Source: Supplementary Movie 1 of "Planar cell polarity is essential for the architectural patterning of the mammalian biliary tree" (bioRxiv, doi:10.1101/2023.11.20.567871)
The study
The authors ask how intrahepatic bile ducts take shape after biliary cells have been specified, and test the role of the planar cell polarity protein VANGL2, using mouse embryos and foetal liver organoids (FLOs). FLOs are made from dissociated embryonic livers (E15.5 in the text, E14.5 in the figure legends) in a medium that selects for biliary-lineage cells.

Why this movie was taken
It shows wild-type (Vangl2+/+) FLO cells after plating as a single-cell suspension; the genotype comes from the text, as the frames carry no genotype label. It is a single greyscale transmitted-light panel with no fluorescent marker. The methods describe growth imaging on an Incucyte S3, one image every 6 h. The printed clock runs from 0d 0h 0m to 5d 12h 0m. Scale bar 400 µm; field 1.75 x 1.29 mm.

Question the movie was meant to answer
How do organoids grow from plated single cells over the first six days or so of culture?

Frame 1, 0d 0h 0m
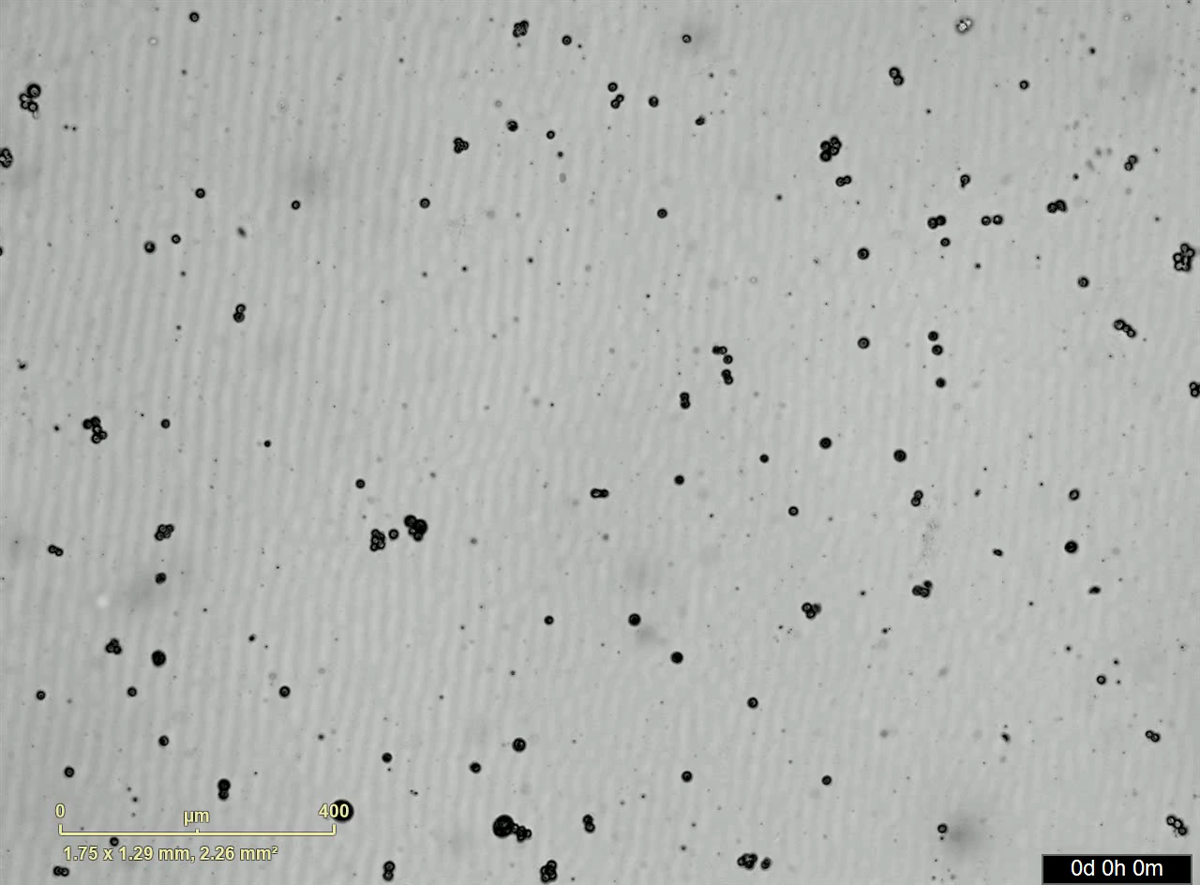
The system is a population of foetal liver cells of the biliary lineage, which in the embryo derive from hepatoblasts and build the epithelial ducts that drain bile. In a duct, each cholangiocyte has an apical face on the lumen, tight junctions that seal it, and a basal face on the matrix. In other biliary cultures, isolated progenitors can divide, polarise and pump ions and water into a shared lumen, forming a hollow cyst. VANGL2 normally helps coordinate cell orientation within the plane of an epithelium; this wild-type culture shows growth with that protein intact.

At the start of the clock the cells have no tissue organisation: most are separate, rounded bodies about 15 µm across, without spreading, protrusions or a visible lumen, as expected after dissociation strips away neighbours and matrix. The suspension is not wholly single, since pairs and clumps of roughly three to eight cells remain, from incomplete dissociation or re-adhesion, so not every later organoid need be clonal. A few bodies reach about 30 µm and could be large cells or tight aggregates. The many specks of only a few micrometres are probably debris or dead-cell fragments. Without a marker, neither viability nor identity can be read, so growth will have to reveal which cells are competent founders.

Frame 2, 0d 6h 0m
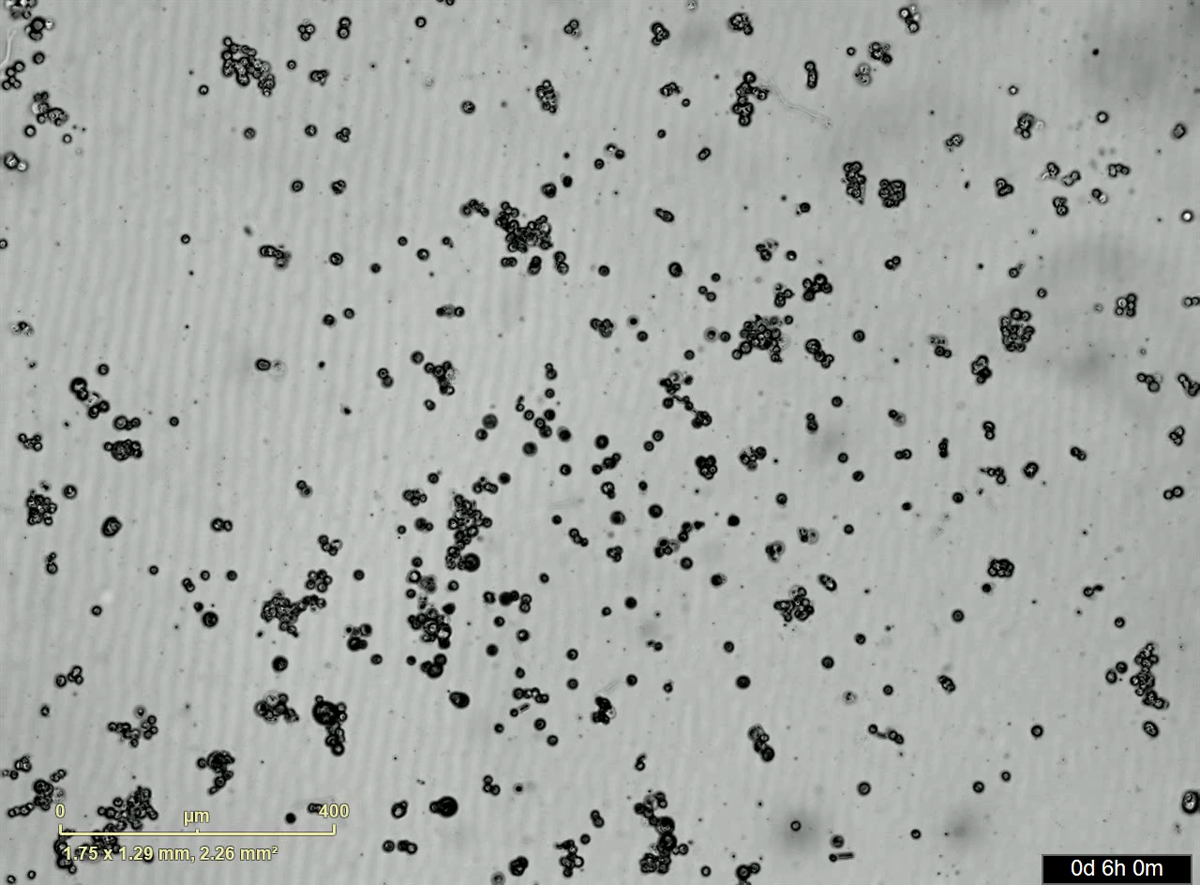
The cells are settling into view and clustering, a step that comes before any growth. Several times more of them are visible than six hours ago. Division cannot explain this, because a fourfold rise would need about two full cycles in 6 h, and mammalian cells generally need well over half a day for one. Most probably they sank into the focal plane from the medium above, so the first frame undercounted the population and is a poor baseline for growth. The original cells and clumps cannot be matched to their earlier positions, so either they were not yet firmly anchored or the imaged plane or field was reset.

Many cells now sit in irregular clusters of about ten to thirty, perhaps held by renewed cadherin adhesion, though some clumps may have settled already formed. Each member keeps its round outline: the clusters have not compacted, and no smooth epithelial wall or clear lumen is visible. With so many cells touching, later organoids could readily have several founders.

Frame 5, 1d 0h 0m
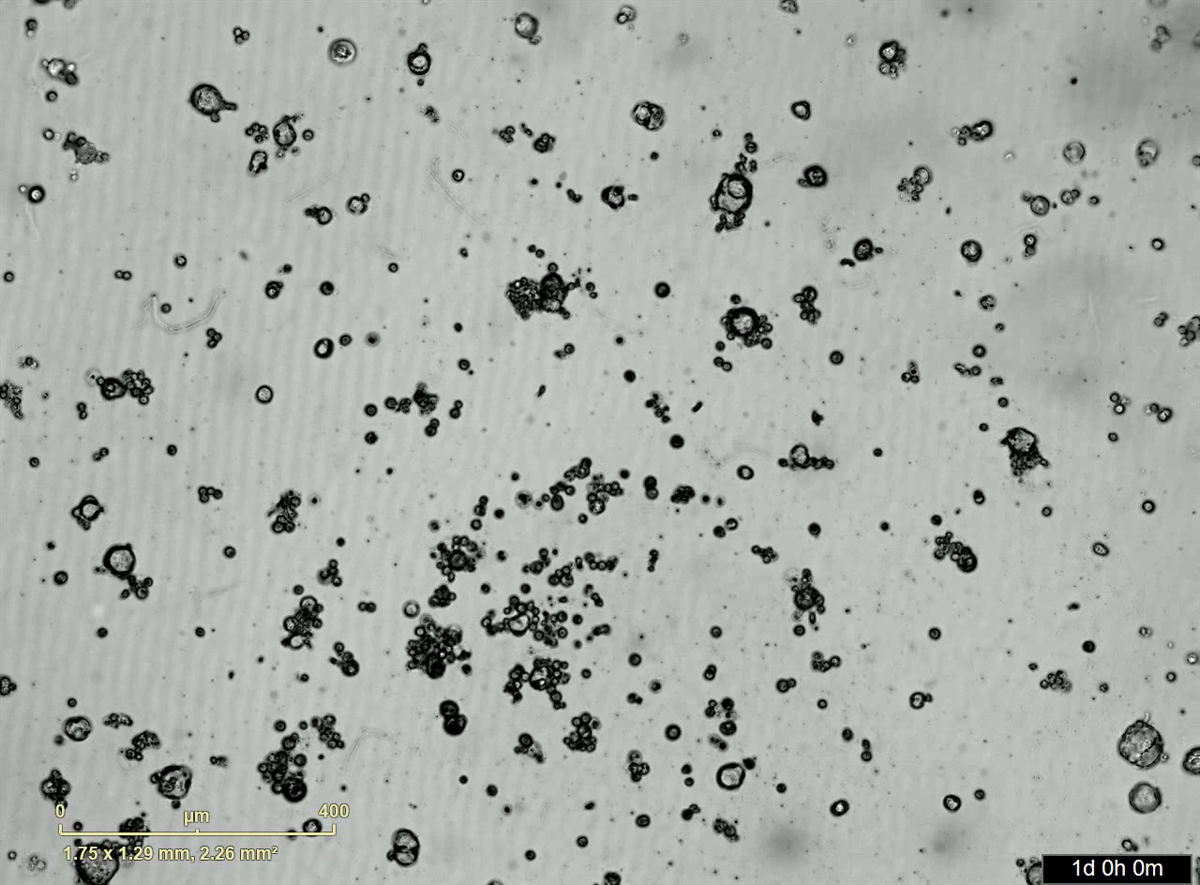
Some biliary cells have begun to behave as an epithelium, organising into small hollow cysts. Smooth, rounded walls now enclose paler interiors, mostly 30 to 65 µm across. The first clear cyst appeared by about 12 h, and more followed by 18 h and one day. Several cysts emerge within clusters: one loose clump in the upper half of the field stays roughly in place, then a smooth-walled sphere forms inside it, still ringed by round cells.

A 60 µm sphere has some 64 times the volume of a 15 µm cell, too much for division in one day. Probably neighbouring cells joined, sealed junctions and polarised, and ion-driven water entry then inflated a shared lumen. Fragments that kept their polarity could also have resealed, which might explain the earliest cysts. Either route favours founding by several cells.

Progress is uneven: many cells remain single and round, and others cling outside the cysts without joining the wall. They may be slower, not competent or dying.

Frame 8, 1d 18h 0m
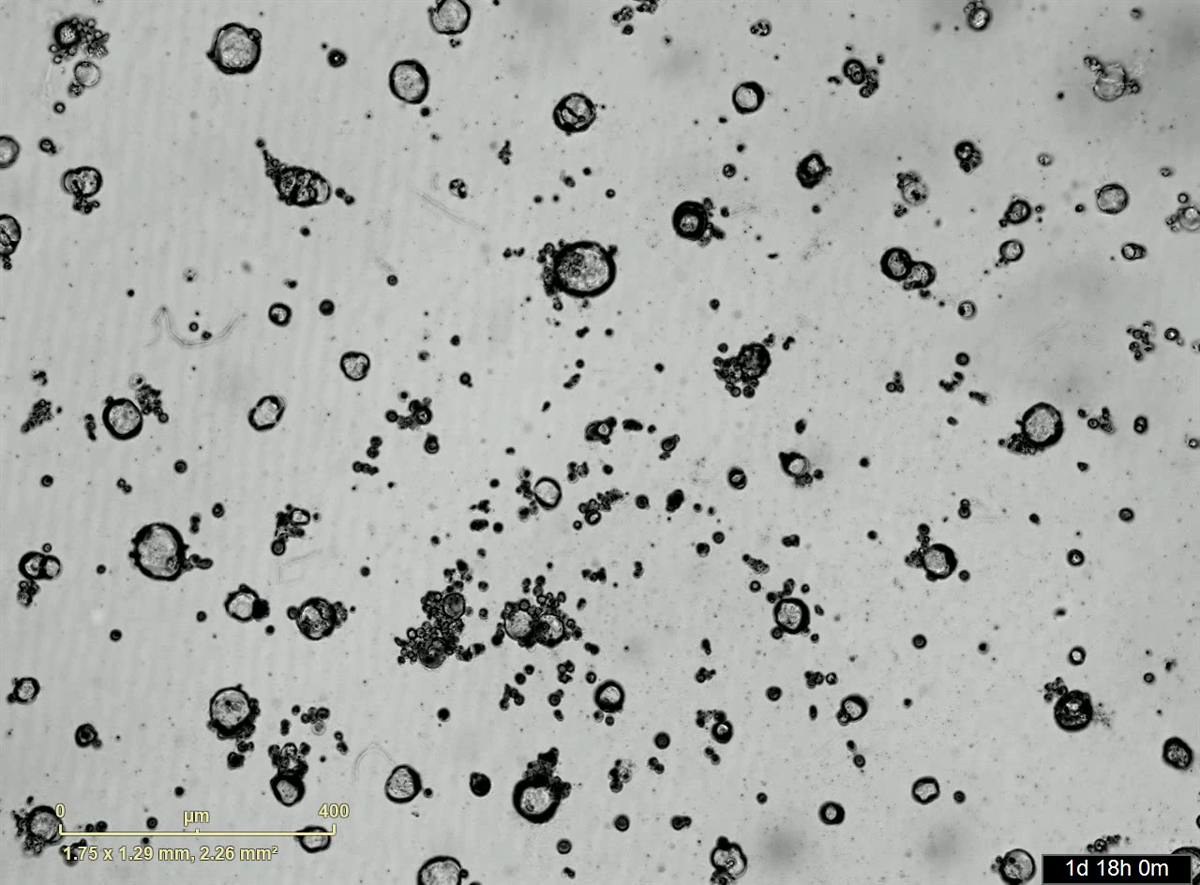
Lumen formation has become the dominant behaviour: smooth-walled cysts are now common across the culture, many 40 to 60 µm wide and the largest almost 90 µm. One isolated body of about 25 µm opened into a hollow cyst of roughly 45 µm with no neighbours joining it, so fluid entry can enlarge a founder without recruitment, perhaps alongside a division or two.

Elsewhere cysts come together. Near the top, separate cysts six hours ago now form one body with several compartments, and two touching cysts lower down appear as a single sphere, suggesting wall contact followed by lumen fusion. This makes organoids still less likely to be clonal.

Inflation is reversible. A cyst about 75 to 80 µm wide shrank to roughly 50 µm within the last six hours, its rim thick and dark, and a few others also contracted. Cells cannot lose volume like that by growth control; leakage through a ruptured or unsealed wall is more likely, supporting a pressurised lumen.

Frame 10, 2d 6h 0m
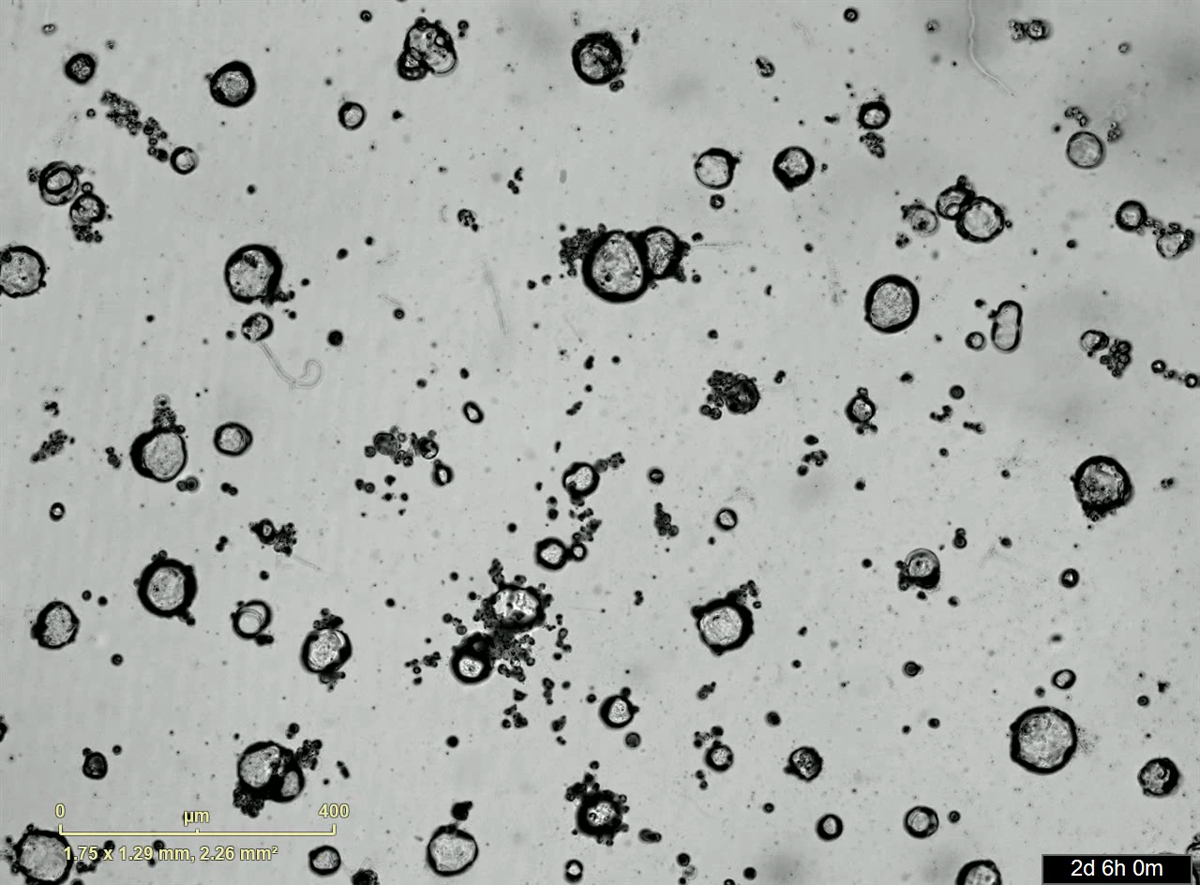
The cysts are consolidating into fewer, larger epithelial sacs through cycles of filling and emptying and through merging. Near the right edge, a dark, contracted cyst stayed at about 55 µm for six hours, then swelled to roughly 100 µm in the next six. That is about a sixfold rise in volume, so water following secreted ions is the likely driver, not division. The cyst that had collapsed earlier appears to have refilled to 80-90 µm before coming to rest against the large central cyst. Collapse is therefore not necessarily death: the epithelium can apparently reseal and resume secretion.

The many-compartment body near the top became one rounded cyst of about 80 µm, which strengthens the case for lumen fusion. Elsewhere two cysts met and now press together while their cavities still look separate, so wall contact can precede lumen fusion by hours. The two loose central clusters drew into contact: one tightened into a dense mass with no clear lumen, then bore a hollow cyst of about 65 µm within six hours. That cluster had already held a cyst of similar size at 1d 12h, so this is more likely a lumen refilling or re-forming than compaction before a first lumen. In the other, two small cysts apparently became one chamber. Many single cells remain small and round.

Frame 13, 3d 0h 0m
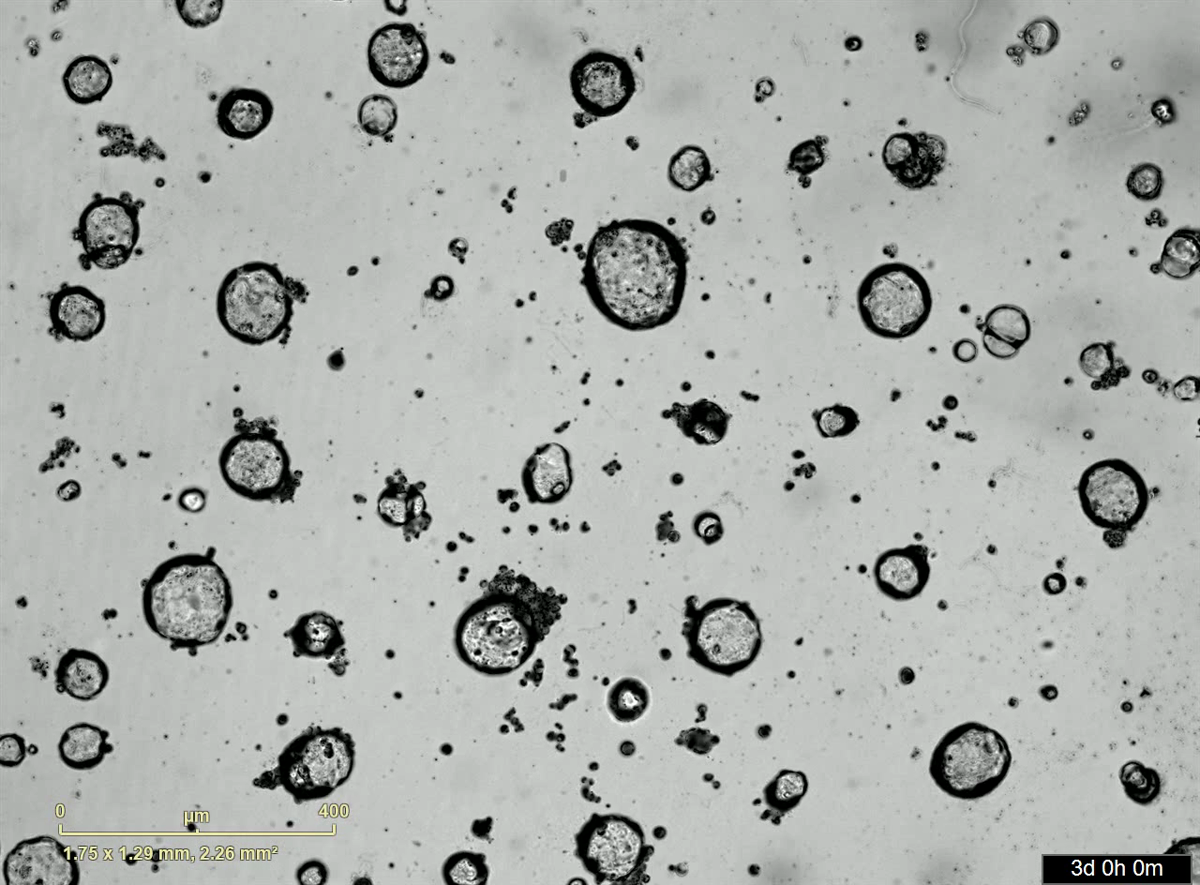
The cysts now enlarge in two ways, by completing fusions and by filling the lumens they already have. The largest central cyst and its neighbour shared a flattened partition six hours after the last note. The partition was gone by 2d 18h, and the single sac then swelled from about 125 to 160 µm, roughly doubling its volume. The lower-left pair kept a partition for at least 12 h before its cavities apparently joined. The pale pair to the right is still divided, so adhesion does not guarantee quick fusion. Perhaps the abutting basal walls and matrix must be cleared first.

A cyst on the left grew more steadily, from about 88 to 135 µm, which roughly doubles its wall area. Division, stretching or both could supply that area. A large cyst near the top instead reached about 115 µm, then lost roughly half its volume in six hours, consistent with leakage.

The central cluster now has one apparent lumen capped by a dense cell mass; many single cells still show no growth.

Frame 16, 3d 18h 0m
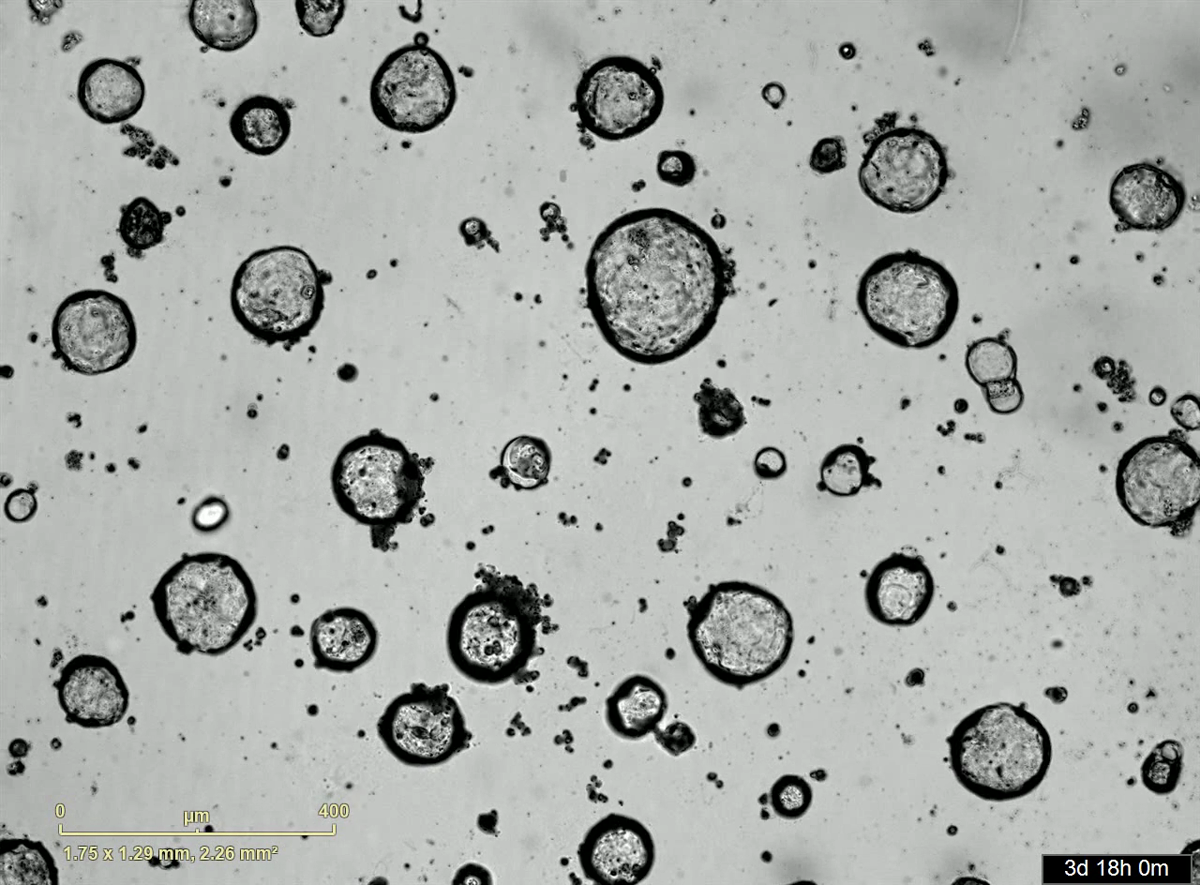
Many cysts now grow in a sawtooth: the epithelium fills, vents and refills, often to a larger size. Several large cysts contracted within six hours and then overshot; the one at lower left went from about 135 to 100 µm, then to 150 µm after 12 h. In each interval some cysts shrank while others swelled, so leakage of individual walls explains this better than a culture-wide shock. Quick refilling implies junctions reseal and secretion resumes, while the larger final size requires added cells, stretched cells or both. The largest central cyst never visibly collapsed. It held near 160 µm for six hours, then widened to about 215 µm over the next 12, a 1.8-fold rise in wall area. Division alone would need almost one full cycle throughout the wall in that time, so stretching probably contributed.

Fusion can be faster than the earlier pairs suggested. At far left, two separate cysts touched, shared a partition, then became one sac within 12 h; the pair left of centre lost its partition within six.

Recovery is not universal: a collapsed cyst at upper left remains small and dark, perhaps dying.

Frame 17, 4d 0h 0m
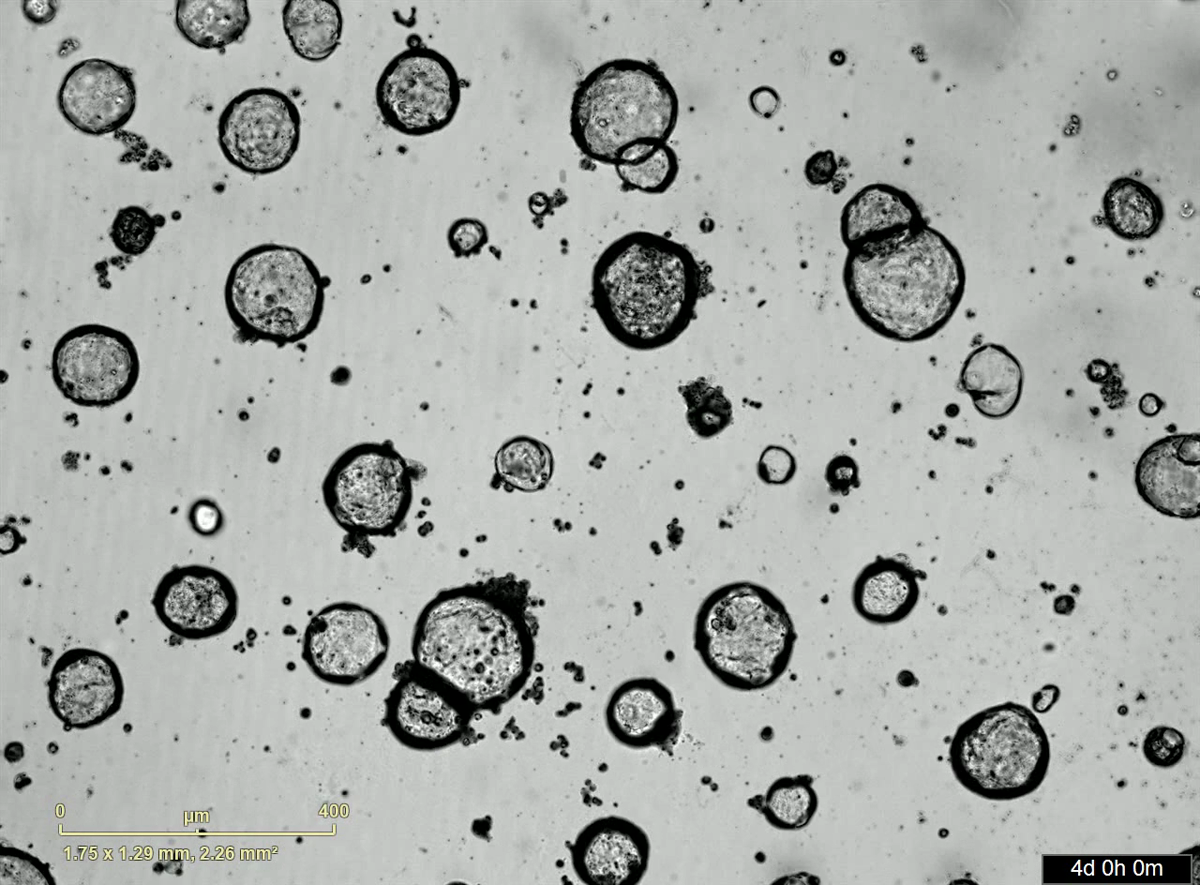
The largest central cyst has finally vented. It fell from about 215 to 165 µm, losing more than half its volume, and its rim thickened around a darker interior. High volume evidently does not exempt a cyst from leakage. Its outline now covers less than 60% of its former area, which supports stretch having supplied part of the earlier gain in wall.

Elsewhere cysts refilled: the one near the top swelled from about 120 to 150 µm, and the small collapsed cyst below it grew from about 55 to 90 µm. The two now overlap in outline, so they touch or lie at different depths.

Two further pairs met and flattened against each other with partitions intact. The right-hand pair had been over 50 µm apart, and swelling alone cannot close that gap, so these cysts also move bodily. The pale pair to the right has apparently joined into one sac, leaving a short internal fold, probably a partition remnant. It may be a second fusion: the sac showed no partition at 3d 6h, when a small neighbour touched it, and then two lobes again, though the original pair could simply have turned end-on. The dark cyst at upper left has not recovered.

